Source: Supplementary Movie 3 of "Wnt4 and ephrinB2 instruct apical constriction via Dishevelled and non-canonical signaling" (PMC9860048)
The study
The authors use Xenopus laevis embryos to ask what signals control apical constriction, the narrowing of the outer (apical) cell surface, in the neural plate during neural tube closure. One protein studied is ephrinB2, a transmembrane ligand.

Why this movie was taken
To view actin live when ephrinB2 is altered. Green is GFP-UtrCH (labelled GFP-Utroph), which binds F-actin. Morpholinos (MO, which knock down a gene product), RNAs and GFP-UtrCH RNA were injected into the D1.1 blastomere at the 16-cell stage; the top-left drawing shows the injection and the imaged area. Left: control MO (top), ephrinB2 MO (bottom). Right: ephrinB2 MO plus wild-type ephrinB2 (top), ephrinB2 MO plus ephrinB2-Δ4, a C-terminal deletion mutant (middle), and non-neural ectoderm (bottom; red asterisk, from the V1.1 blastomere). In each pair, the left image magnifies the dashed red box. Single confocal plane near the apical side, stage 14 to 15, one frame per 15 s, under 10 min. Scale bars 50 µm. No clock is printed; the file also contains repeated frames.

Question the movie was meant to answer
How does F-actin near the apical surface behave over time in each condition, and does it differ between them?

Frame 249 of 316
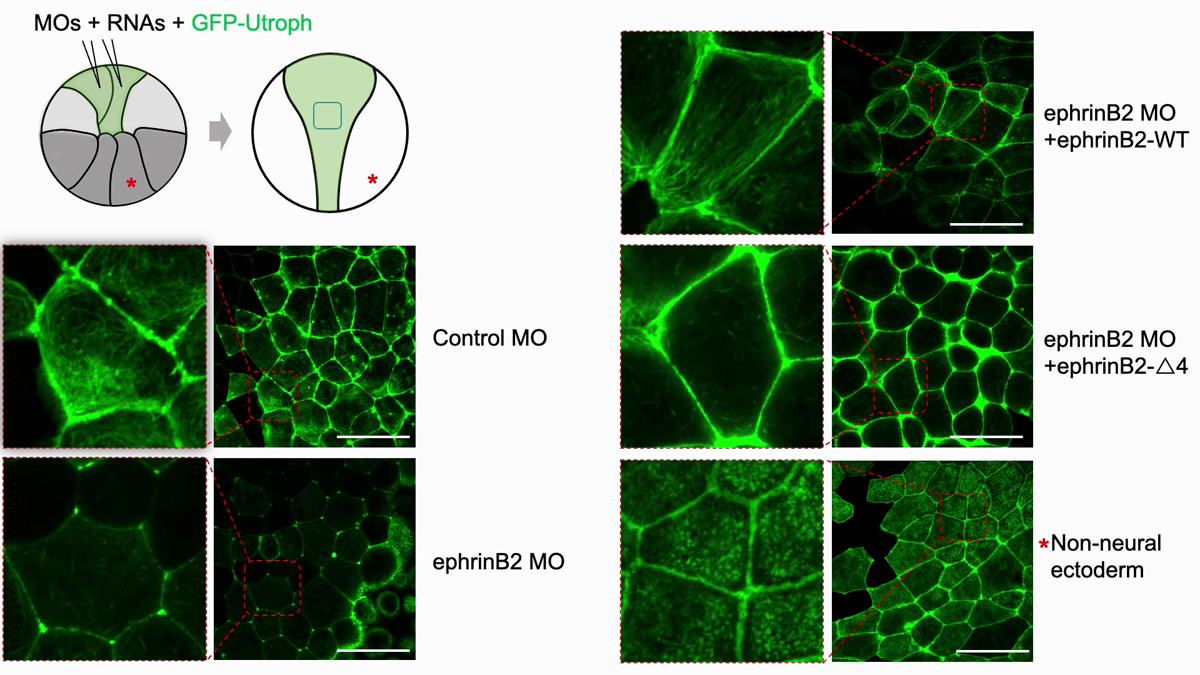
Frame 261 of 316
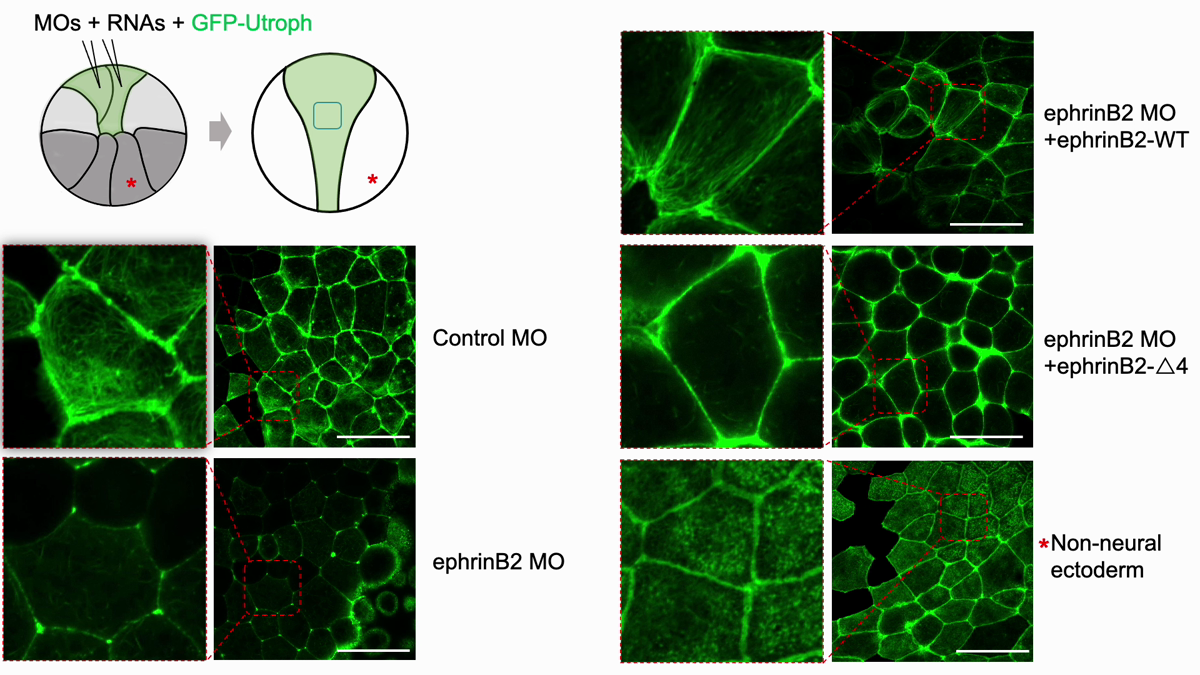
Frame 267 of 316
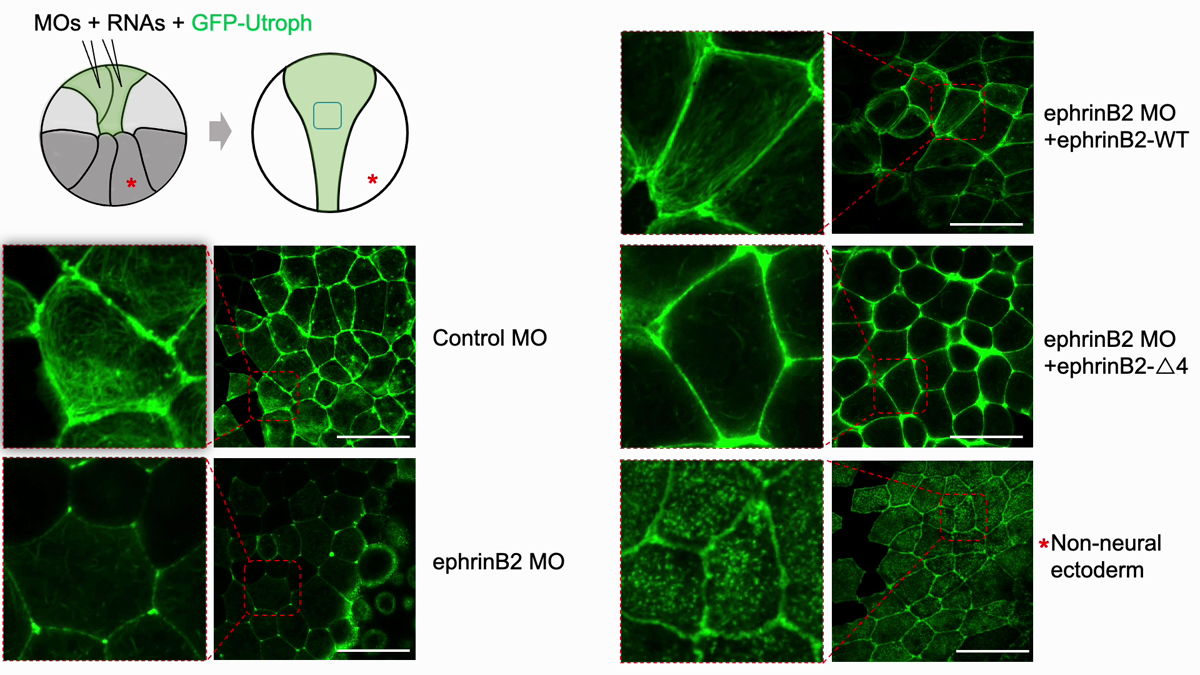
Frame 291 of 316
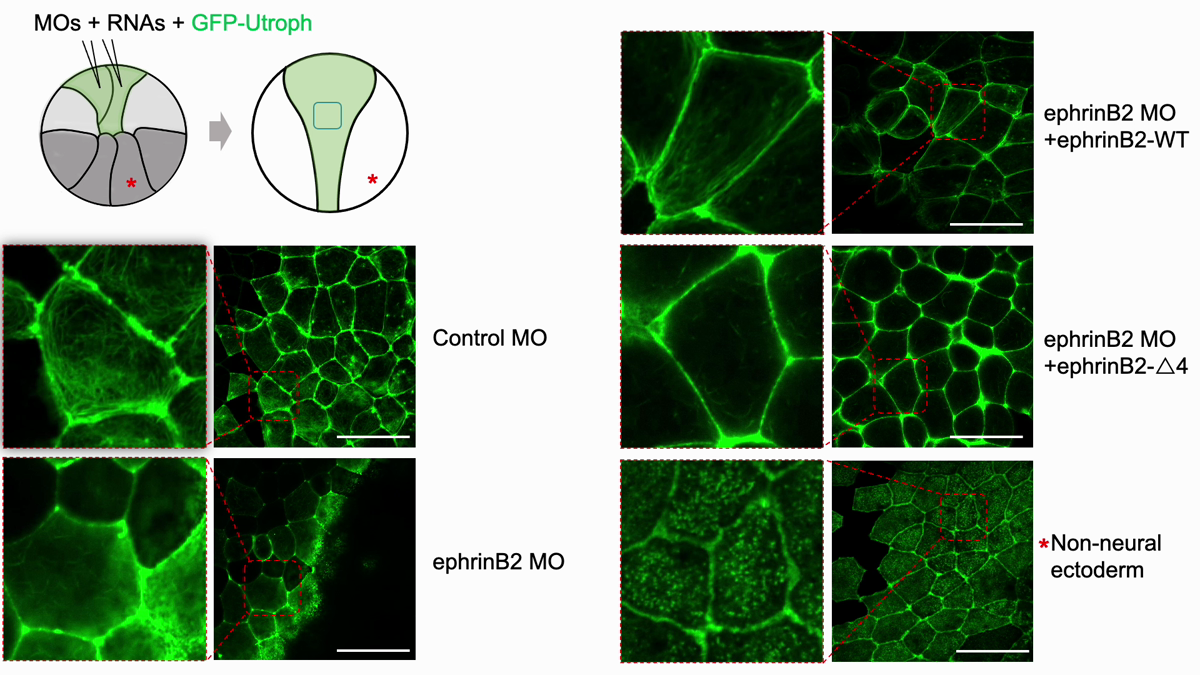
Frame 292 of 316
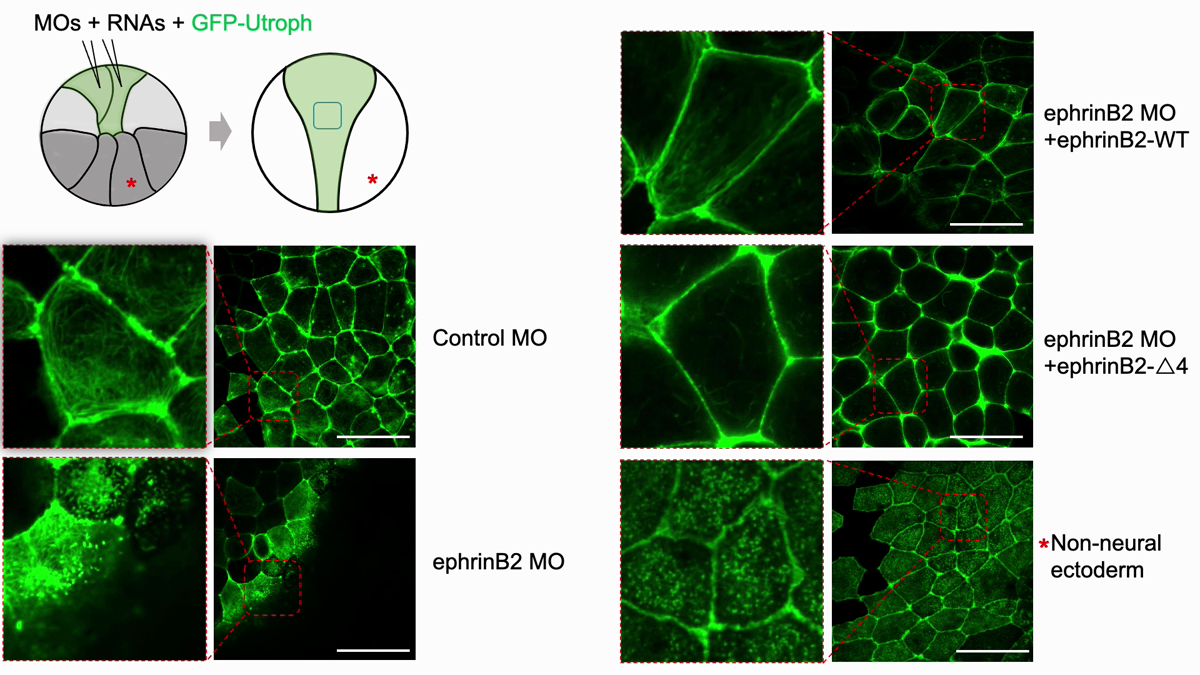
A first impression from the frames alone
Local F-actin tufts appear late in individual control cells, out of step with the tissue. Seen: late in the control recording a bright tuft stands out near one border of an upper cell, and a smaller cluster stands out within another cell. Most neighbours do not brighten with them, and the opening view that returns at frame 316 lacks comparable tufts. The abrupt mesh return near frame 182 was tissue-wide and fits refocusing; these are local, as real medial assembly or contraction would be. Established: pulsed medial contractions are described in frog neural plates [PMC9010020]. Inference: these cells outside the magnified box are the best candidates for genuine medioapical events. The tufts last for several images, so they may instead be stable foci, protrusions or tilted cortex.

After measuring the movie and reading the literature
Lone actin tufts in frog neural cells
In a filmed sheet of frog neural cells, actin clearly built up inside 1 of 20 tracked cells, and less certainly in a second, over about four minutes while most neighbours dimmed; neither cell measurably shrank, and similar frog actin tufts are already described.

Three tests that the contraction reading needs could not be run: there is no myosin reporter, no z-stack, and the recording ends before the tuft dissolves. Two that could be run, shrinkage and inward flow, found nothing.

During frog neural tube closure, cells narrow their outer surfaces using actin networks. The first reader saw two late actin tufts in the control field and took them as candidates for real local contraction events.

The control recording is 51 real images, each repeated about six times, then a black image and a restart. It is well registered. The field brightens in one step near frame 182, then dims; this looks like a moving focal plane (inference).

Against that dimming, I compared every interior site of 20 tracked cells just after refocusing and at the end. The median fell in all 20. Well inside the borders only 2 of 20 rose strongly, the two named. With a looser border margin it is 5 of 20, and another measure ranks several other cells as high. So the tufts are local, but not unique.

The cluster cell is convincing. Its site stays dim through the early planes, then climbs from about 47 to 150 while the far side of the cell falls from 60 to 29. Foci grow in place from about frames 224-236 and are still there at the end. The upper tuft is weaker: an actin fringe was already there, and a fixed region was brighter early than late. Tilt or focus could contribute.

'Late' is also too strong: 11 of 20 cells had some smaller local rise in the first half by a lenient test, and the cluster cell itself had an earlier patch that rose and faded.

Neither cell measurably contracts: areas hold within about 2% and their slopes lie inside the range of other cells.

Movie 6 has one similar event, 59 to 148, in a rescue panel rather than a control, with one neighbour flat and another rising modestly. No clear case was found in the two other controls. My detectors could not compare conditions, so nothing is said about ephrinB2.

The paper describes actin bundling in controls; Figs 2c and 3f show single stills of other cells, and the authors told a reviewer the recordings were insufficient for contractility. Apical actin asters lasting minutes, with myosin-rich cores, are published for frog embryos including the neural epithelium (PMC6171965). What is seen here is one clear and one doubtful further example.

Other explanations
1) Focus bringing tilted or domed cortex into the single plane: about 0.18 for the cluster, 0.45 for the upper fringe. For: the tissue-wide step at u30-31 and the later field decline show the plane moves, and the authors say focus was hard to hold. Against, for the cluster: the site stays at 21-34 across the early planes and 45-48 after the refocus, yet reaches about 150 while the rest of the cell dims. A z-stack was needed and does not exist.
2) Protrusions, endocytic actin or an intruding cell: about 0.12. For: grouped puncta. Against: away from vertices, fixed in place. Not excluded.
3) Contraction pulse (sub-case of the best explanation): about 0.15. For: published asters are correlated with shape change. Against: area within about 2%, slopes inside the neighbour range, flow within random range. A weak or later contraction is not excluded.
4) Display, splice or repeat artefact: below 0.02.

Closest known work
Nearest: PMC6171965 (passages opened): 'actin asters' in Xenopus laevis, in the apical cortex of neural epithelial cells and across neural epithelium as the tube closes; they form, persist a few minutes and dissipate, cores enriched in myosin II lagging actin; some are stable. Same: tissue, local F-actin foci, minutes. Differs: myosin shown there; here the end is unseen and no shape change is measured. Left as new: nothing beyond one more example.
PMC9010020 (passages opened): tracks medial actin and area per cell in X. tropicalis neural closure, reports cell-to-cell heterogeneity and cites pulsed medial contractions (Christodoulou and Skourides 2015; Suzuki 2017: not opened, not found by my searches).
PMC6424563 (passages opened): aster-like structures, rotating bundles, cortical waves in X. laevis gastrula epithelium; anillin focus.
PMC10733383 (passages opened): constricted cells interspersed with expanded ones; about area, not actin tufts.

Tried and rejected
Automatic watershed split and merged cells; replaced by hand-seeded tracking, which still has errors in some lower cells, left out of the 20. First cross-panel detector missed the visible cluster, so its zeros mean nothing. Second version found it (99 px) but was swamped by moving borders and by the morphant field leaving focus (23 'events' in the ephrinB2 MO panel), so conditions cannot be compared. Optical flow: not distinguishable from random sites. Because the ROIs were hand-picked, a whole-field test over 20 cells was added; it keeps the two cells at a strict margin but adds others at a looser margin and early in the recording.

